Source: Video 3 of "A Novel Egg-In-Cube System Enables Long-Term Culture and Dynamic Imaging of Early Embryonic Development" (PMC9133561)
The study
The authors transfer the contents of quail eggs into a small clear-walled cube, keeping the embryo on its own yolk, and try this culture with several kinds of microscopy and manipulation.

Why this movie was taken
It is a proof of concept for studying regional blood flow in the cube. A wild-type embryo at about day 3 (given as E3 or HH18, but HH15/E2.5 in one heading) had 1 µm crimson fluorescent microspheres injected into the left lateral vitelline vein, along the direction of flow. Red is bead fluorescence; vessel walls and blood cells are not labelled. The view is dorsal, of extra-embryonic vessels on the embryo's left side, in single-plane 2D on an upright fluorescence stereomicroscope. The file first shows a wide view (A, scale bar 150 µm), then a zoomed region of A with small capillaries (B, scale bar 50 µm). Frames were taken every 50 ms, 152 time points in all (about 7 s); the zoomed part may cover less time.

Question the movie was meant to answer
How do injected beads behave in the extra-embryonic vessels, and can single beads or clusters be followed well enough to measure their speed?

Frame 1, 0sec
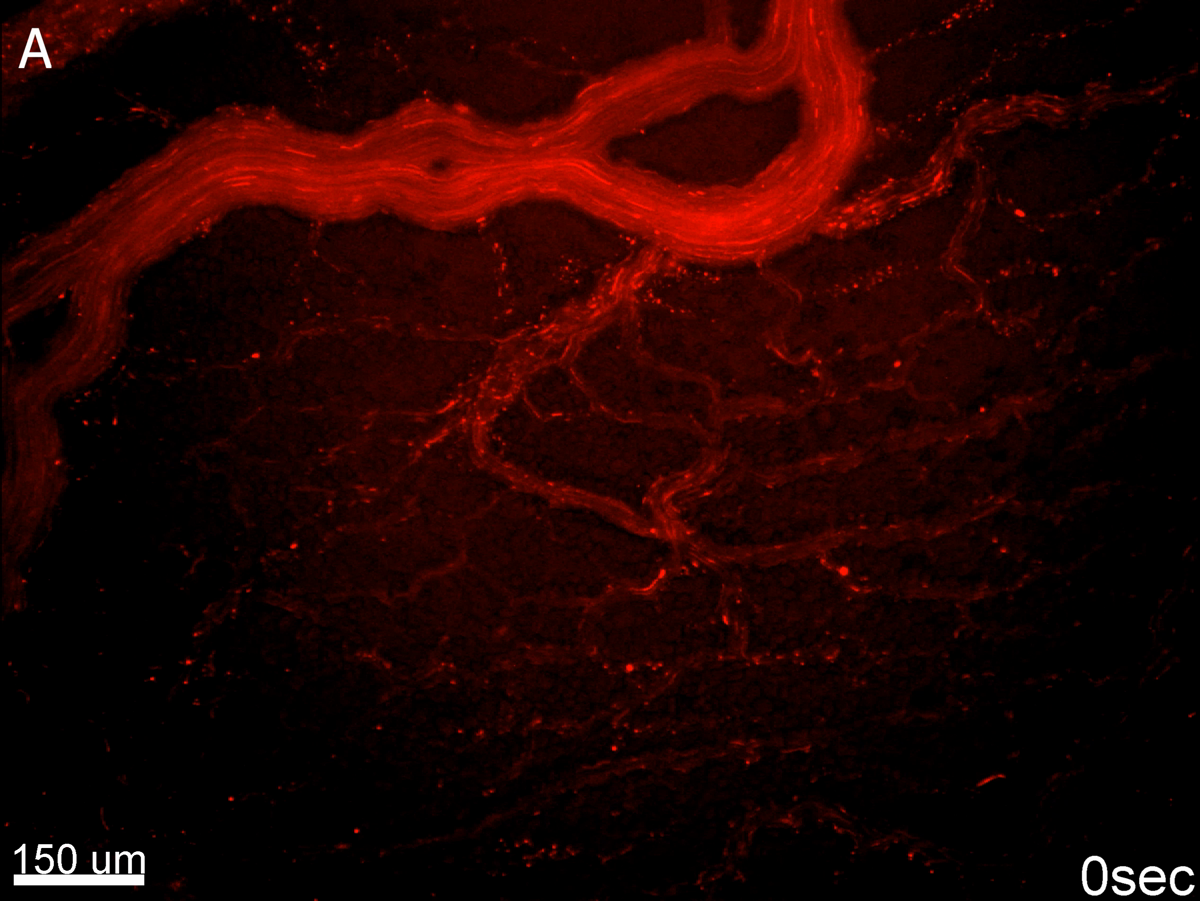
The yolk-sac circulation of a quail embryo at about day 3 is already carrying the injected beads through vessels of very different sizes. At this stage the beating heart drives blood out through vitelline arteries into a capillary plexus spread over the yolk, and vitelline veins return it, bringing nutrients and oxygen to the embryo. The 1 µm beads are far smaller than the blood cells and should travel passively with the blood, so the movie asks whether their paths and speeds report local flow.

The beads have spread well beyond a single vein. The large vessel, roughly 100 µm wide, carries so many that its lumen is filled, and they blur into long streaks parallel to the wall, which indicates fast, orderly, laminar flow. These streamlines part around a large tissue island and a much smaller one, then rejoin. Such small islands could be intussusceptive pillars or remnants of plexus remodelling; one frame cannot tell. Side branches and the fine network hold fewer beads, mostly dots and short streaks, consistent with slower flow. Some bright spots may be clusters or beads stuck to endothelium or taken up by cells. Flow direction, and so whether the trunk is artery or vein, cannot be read from this frame alone.

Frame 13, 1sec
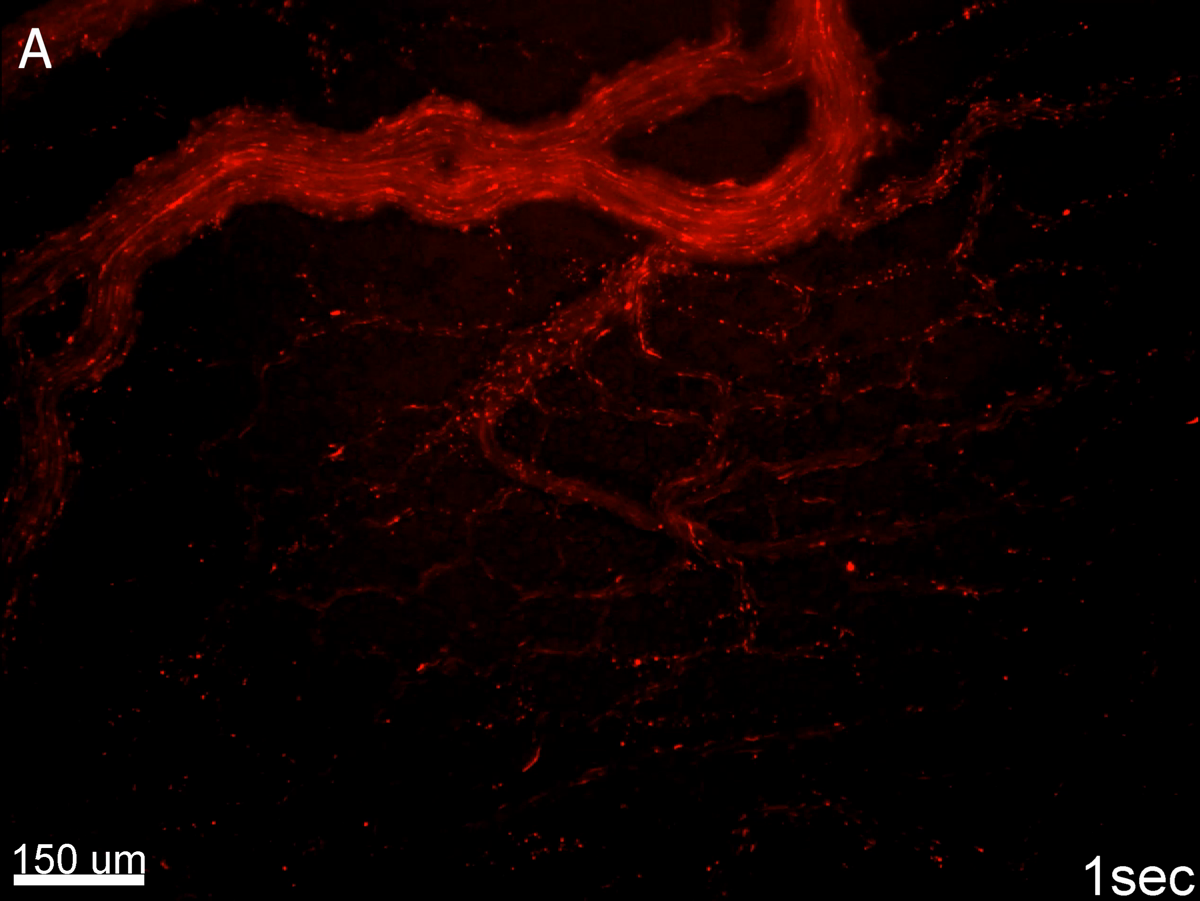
The fine network is draining toward the larger vessels. A bright bead cluster passes through the branch point at the loop's corner, travels up the loop's narrow arm and along the capillary leaving its top, and nears the broad oblique branch beside the trunk. It covers about 210 µm in 0.35 s, roughly 0.6 mm/s. Capillaries collecting into a wider branch suggest that the trunk is a vein, although flow from the branch into the trunk is not yet resolved.

Beads in the trunk now appear as shorter streaks, and the branches show more separate dots. The unlabelled tissue between the vessels dims in the same frame, after several frames of rising and falling, so a shorter effective exposure or a focus change explains the short streaks better than slower blood. Easier separation of beads in dim frames would exaggerate any real slowing.

Two bright spots in the lower network shift only with the surrounding tissue, by about 10 µm, so those beads are probably stuck to endothelium or taken up by cells, and must be excluded from speed measurements.

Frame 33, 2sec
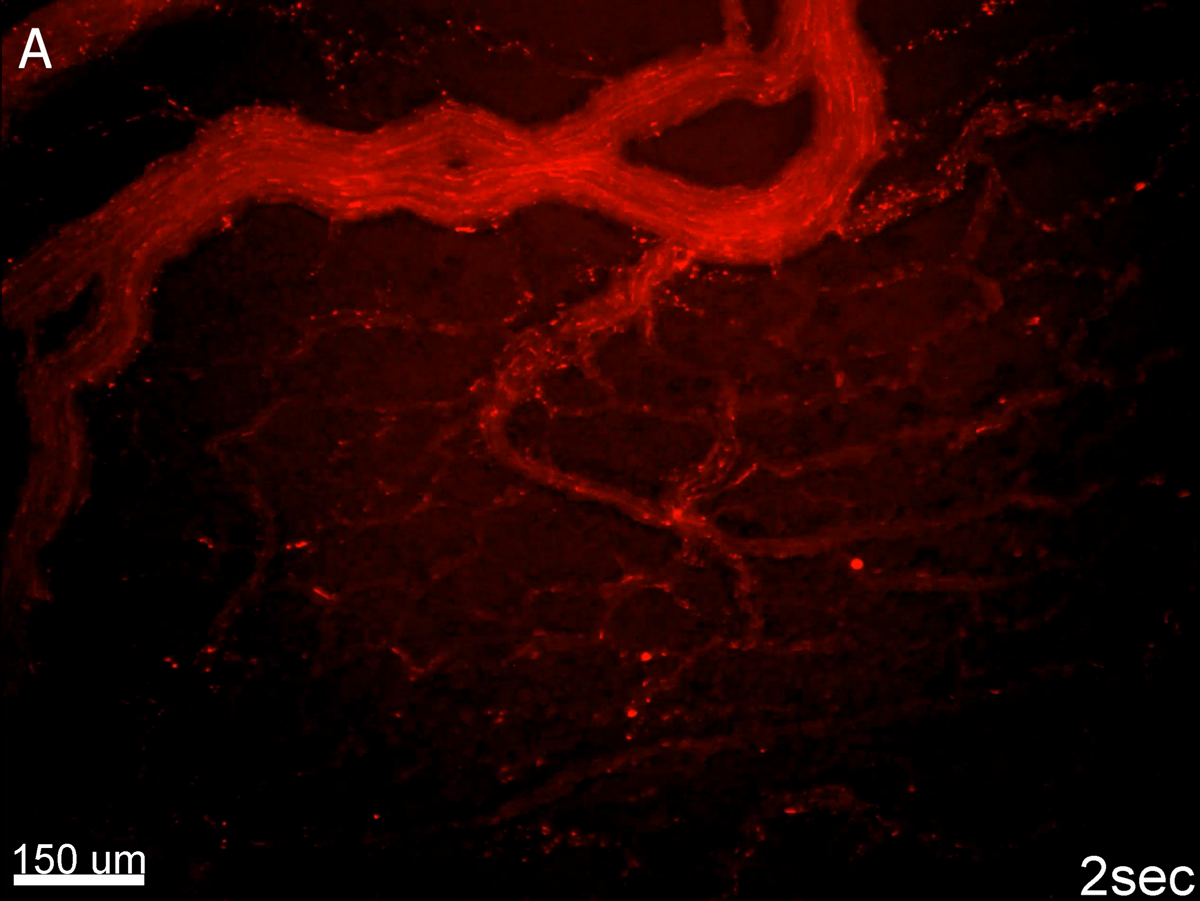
Blood keeps running along the same routes, and no heartbeat pulse can be separated from changes in the recording during this second. Through the first half, trunk beads alternate between long streaks and dashes from one frame to the next, and the unlabelled tissue brightens and dims with them. A swing completed in 0.1 s is too quick for an avian heart at this stage, which in chick beats roughly one to two and a half times per second (PMC4019654, PMC3402486), so alternating exposure is the likely cause. Later the tissue glow steadies for about 0.4 s, and the streaks show no clear surge, although that is too short a window to rule one out.

The streamlines part around both islands without visible swirling, so flow stays laminar. Beads in the oblique branch leave shorter streaks than trunk beads in the same frames, indicating slower flow there. Several capillaries that showed separate dots look more continuous in the brighter frames, so they need not carry faster blood.

The two lower bright spots move about 10 µm along with the tissue, supporting arrest on or in tissue. Speed measurements must subtract this motion. Trunk direction remains unresolved.

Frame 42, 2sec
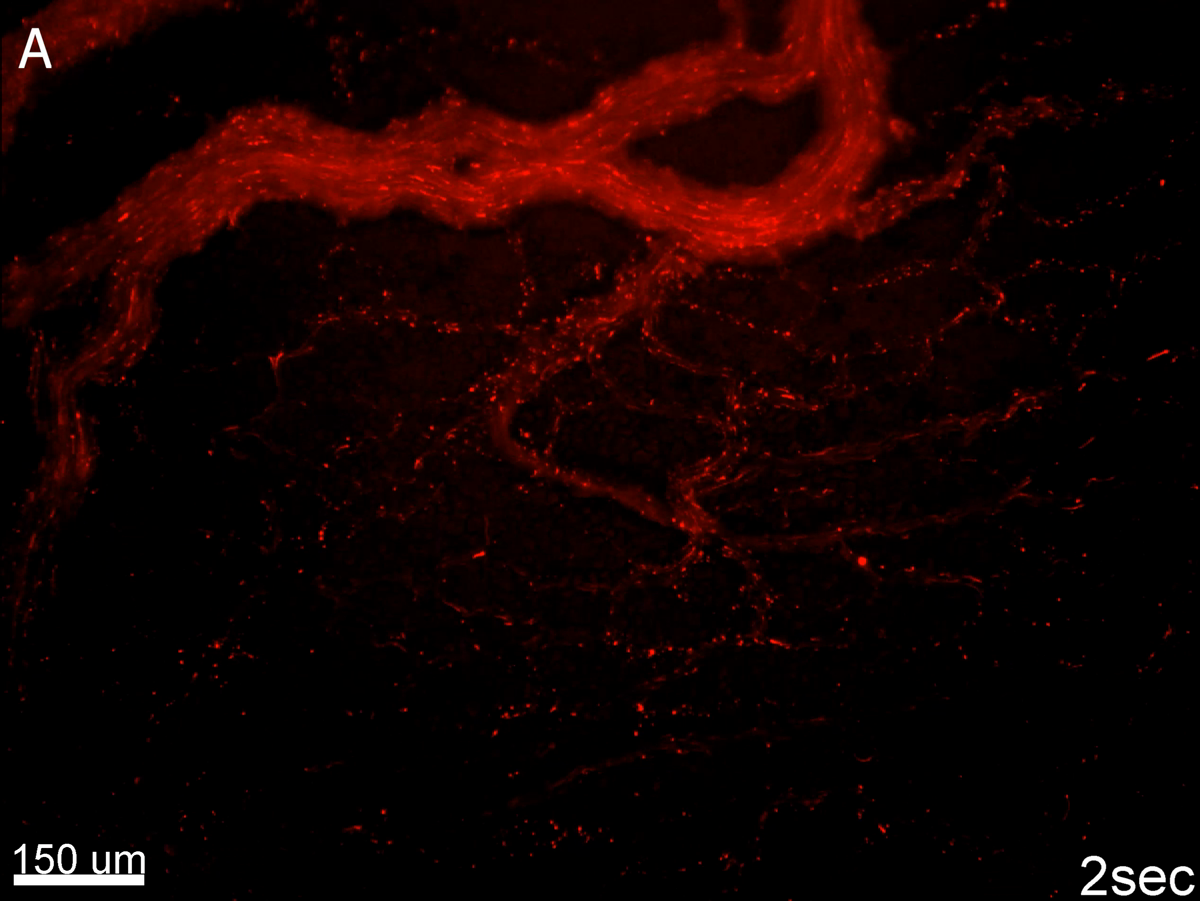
Blood keeps moving through the trunk and plexus while the recording itself changes strongly. After a bright flash of the whole field, bead streaks in the trunk and capillaries merge into continuous bands, break into short dashes within about one frame, lengthen again, then end as dots and dashes. The unlabelled tissue between the vessels brightens and dims in step with them, which blood speed alone should not cause. Varying effective exposure is therefore the likely cause, and a real pulse may still be hidden underneath.

In the sparse bed, a bright bead or cluster moves inward toward the loop, covering roughly 125 µm in 0.3 s, about 0.4 mm/s. It keeps advancing whether the frame is bright or dim, which supports exposure rather than stop-and-go blood.

Flow still parts smoothly around both islands, and trunk beads leave longer dashes than most plexus beads in the same frame, supporting faster trunk flow. Fine capillaries now show beads strung out in single file, separate enough to follow. The two arrested spots and a third to their side shift only several micrometres, roughly with the tissue. Trunk direction remains unresolved.

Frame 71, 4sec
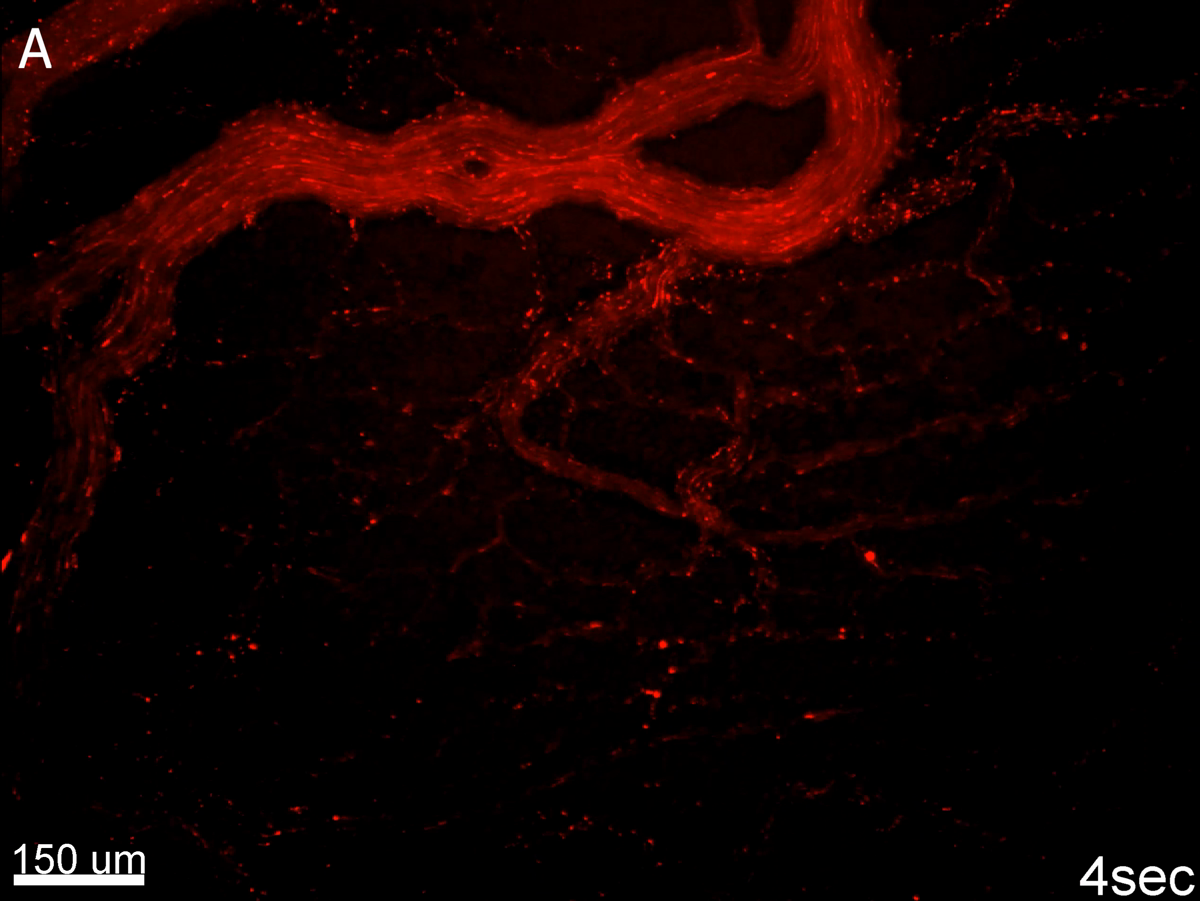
The sparse outer bed drains through the loop into the oblique branch. The bright bead or cluster already crossing the bed reaches the loop's corner, climbs the narrow arm, turns into the thin capillary crossing the loop and arrives beside the oblique branch. It covers about 600 µm in 1.3 s, close to 0.5 mm/s on average, although at the crowded corner a similar bead could have been mistaken for it. This favours a collecting role for the oblique branch; trunk direction itself remains unresolved.

Trunk blood still parts around both islands and rejoins. The smaller one, roughly 20 µm across, stays bead-free as its neighbours stream past, so it is probably solid tissue such as a pillar rather than a chance gap between beads. The oblique branch carries mostly dots and short dashes beside longer trunk streaks, so its blood is probably slower. Streak length and tissue glow rise and fall together from frame to frame, so exposure again explains most of the apparent surging.

The arrested spots remain, and a small group in the sparse outer plexus probably joins them. The small island shifts about 16 µm and the brightest arrested spot about 11 µm, continuing the same slow drift as before rather than oscillating. The membrane is therefore creeping and perhaps stretching as the embryo or yolk moves, so speed measurements need local correction.

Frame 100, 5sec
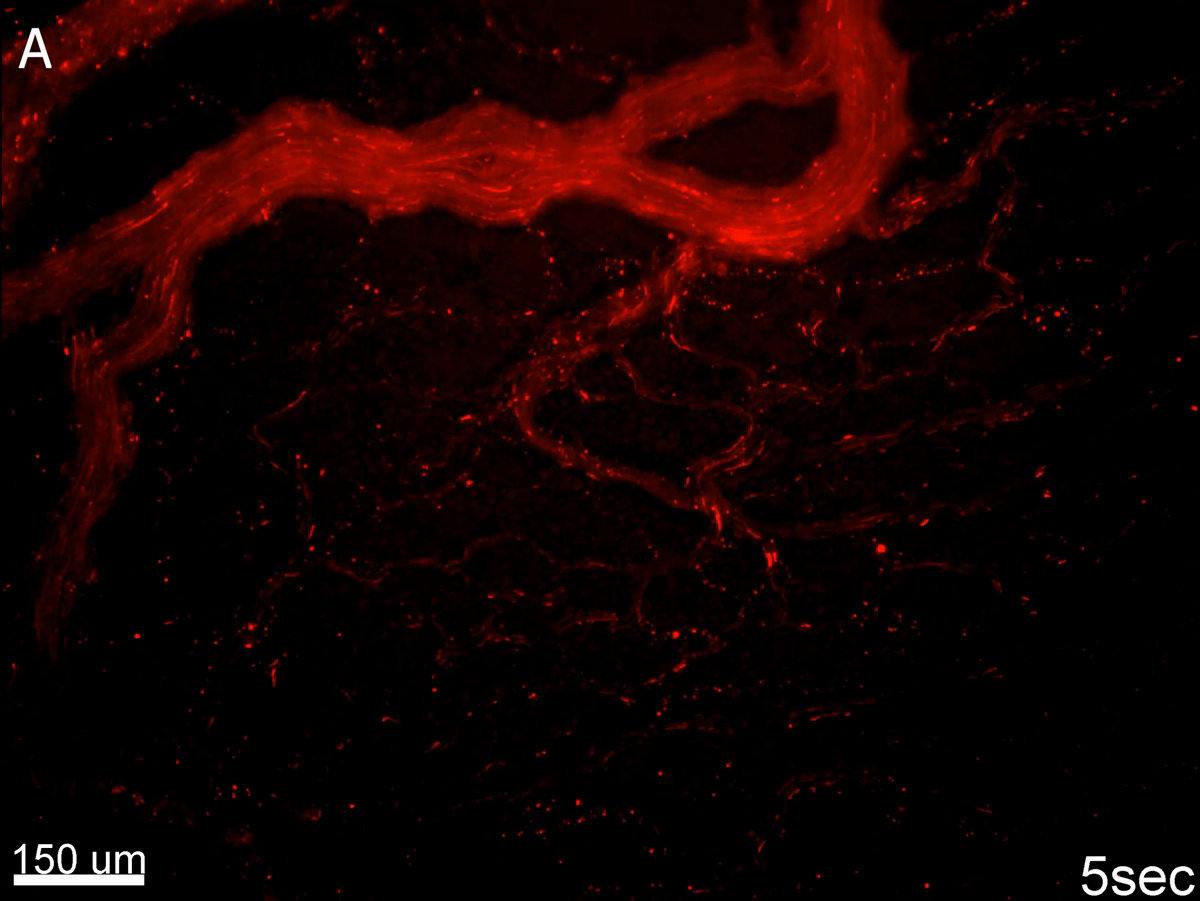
The trunk now shows its direction, because a large bead clump is carried along it through successive frames. It shoots past the small island as a streak more than 100 µm long, at roughly 3 mm/s, strikes the tip of the large island, slides along that island's trunk-facing margin at about 0.4-0.9 mm/s, then follows the bend and leaves the field. The slowing is what a clump pressed against a wall should do, since drag slows the outer layers of laminar flow while the axis runs fast. Blood therefore runs from the small-island side toward the bend and beyond.

Beads in the oblique branch and in the side branch at the trunk's far end also advance toward the trunk, some near 0.1 mm/s along the margins, so the trunk receives blood from its branches and is probably a collecting vein. Drainage is not simple, however: two long vessels on the far side of the loop carry beads away from it, so the loop's corner passes some blood on elsewhere.

Fine vessels below the loop are traced by beads over longer stretches, probably because beads arrive intermittently or focus shifts rather than because capillaries opened. The small island is nearly veiled by bead glow, yet streamlines still bend around it; a pillar is unlikely to dissolve within a second. Arrested spots again shift by about 15 µm, so tissue motion continues.

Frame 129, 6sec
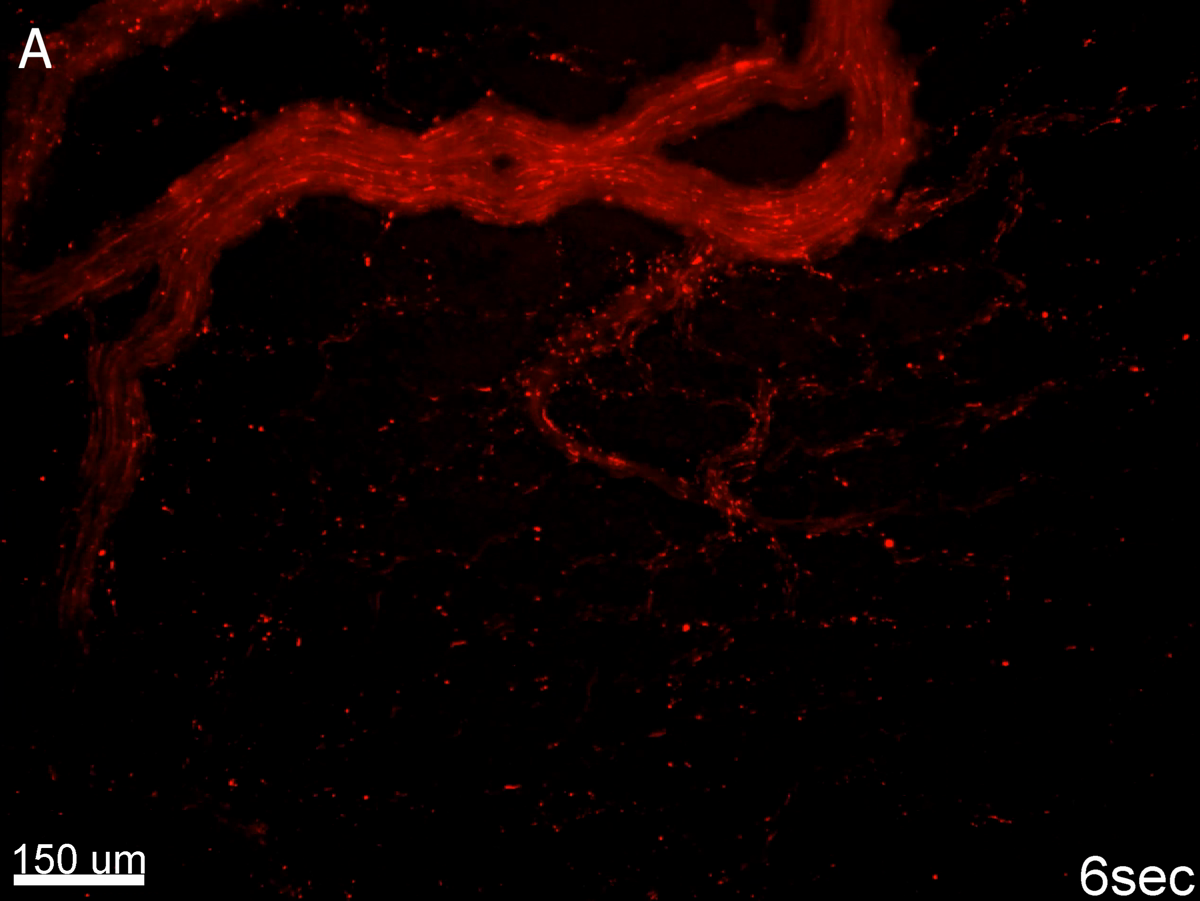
The plexus delivers blood through the loop into the oblique branch and on toward the trunk. A large bead cluster at the loop's corner climbs the narrow arm, turns into the thin crossing capillary, rises through a short capillary and enters the oblique branch, covering about 270 µm in 0.6 s, roughly 0.45 mm/s. Once inside the branch it keeps moving toward the trunk, but more slowly, near 0.3 mm/s, as expected where the channel widens. This follows the drainage path directly into the branch. In the trunk, another clump runs toward the small island at about 2 mm/s, several times faster than the capillary cluster.

Early on, trunk beads switch between fuzzy dots and long streaks in alternate frames, and the whole trunk loses sharpness in some of them. Defocus and exposure explain this better than a pulse. The final shortening comes with dimmer tissue and is equally untrustworthy; the fading capillaries need not have closed.

The small island is distinct again, strengthening the pillar reading. It shifts about 20 µm and the arrested spots about 10-15 µm, so the membrane is still moving and perhaps deforming.

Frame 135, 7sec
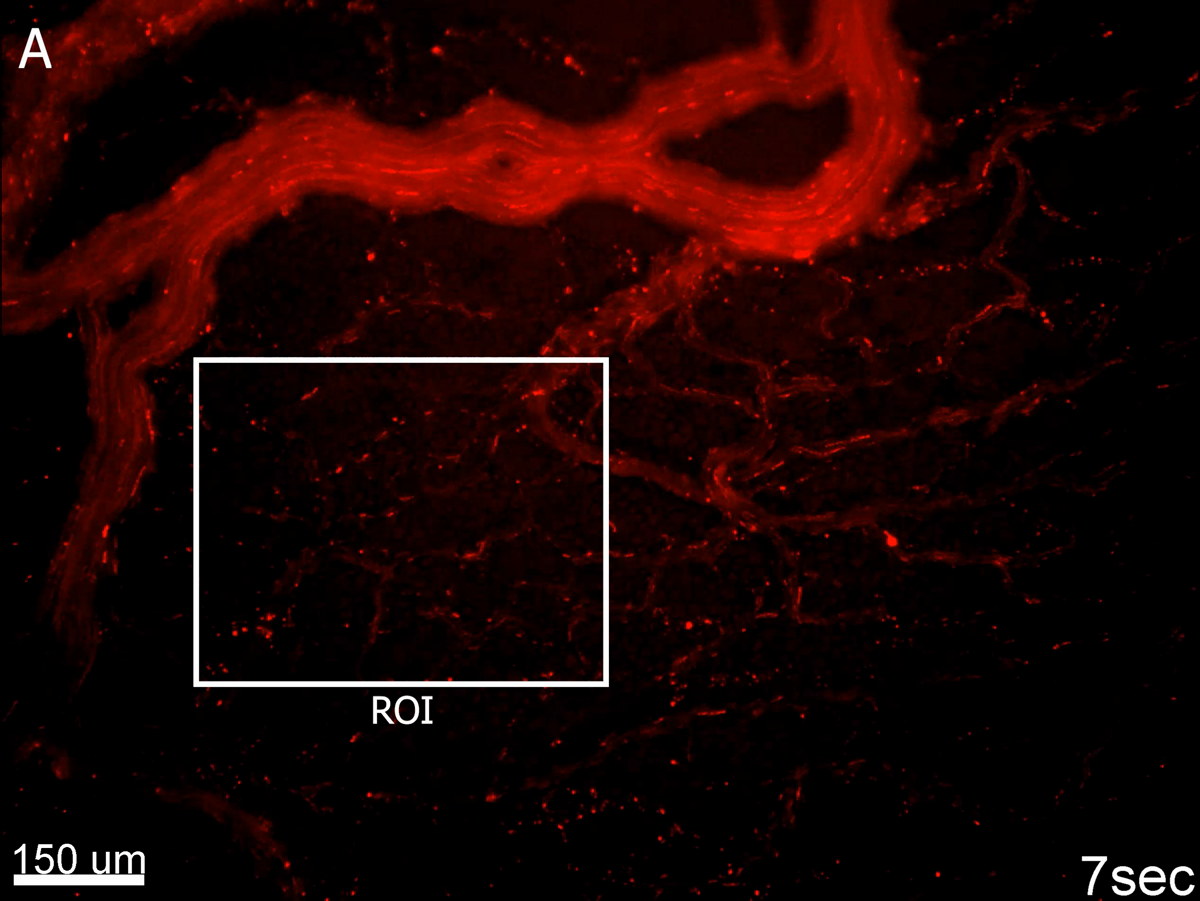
The capillary bed beside the trunk is sparsely but actively perfused, and the authors box it for the closer view, probably because beads there are far enough apart to follow singly. On a winding capillary in that area, a bright bead or cluster appears to advance about 40 µm toward the trunk's side in 0.1 s, roughly 0.4 mm/s if it is the same one. This fits a draining plexus, but the capillary's junction with the trunk is not visible.

One spot between the trunk and the boxed bed stays put as trunk beads stream past, so it is probably another arrested bead. The islands and other arrested spots shift only about 2-3 µm, making this a calm interval for measurement.

Trunk beads shorten to dots as the tissue dims, then lengthen as it brightens, again pointing to exposure rather than a pulse. Vessels at the bed's outer edge and a side branch near the bend become clearer with this brightening, so they need not be newly opened.

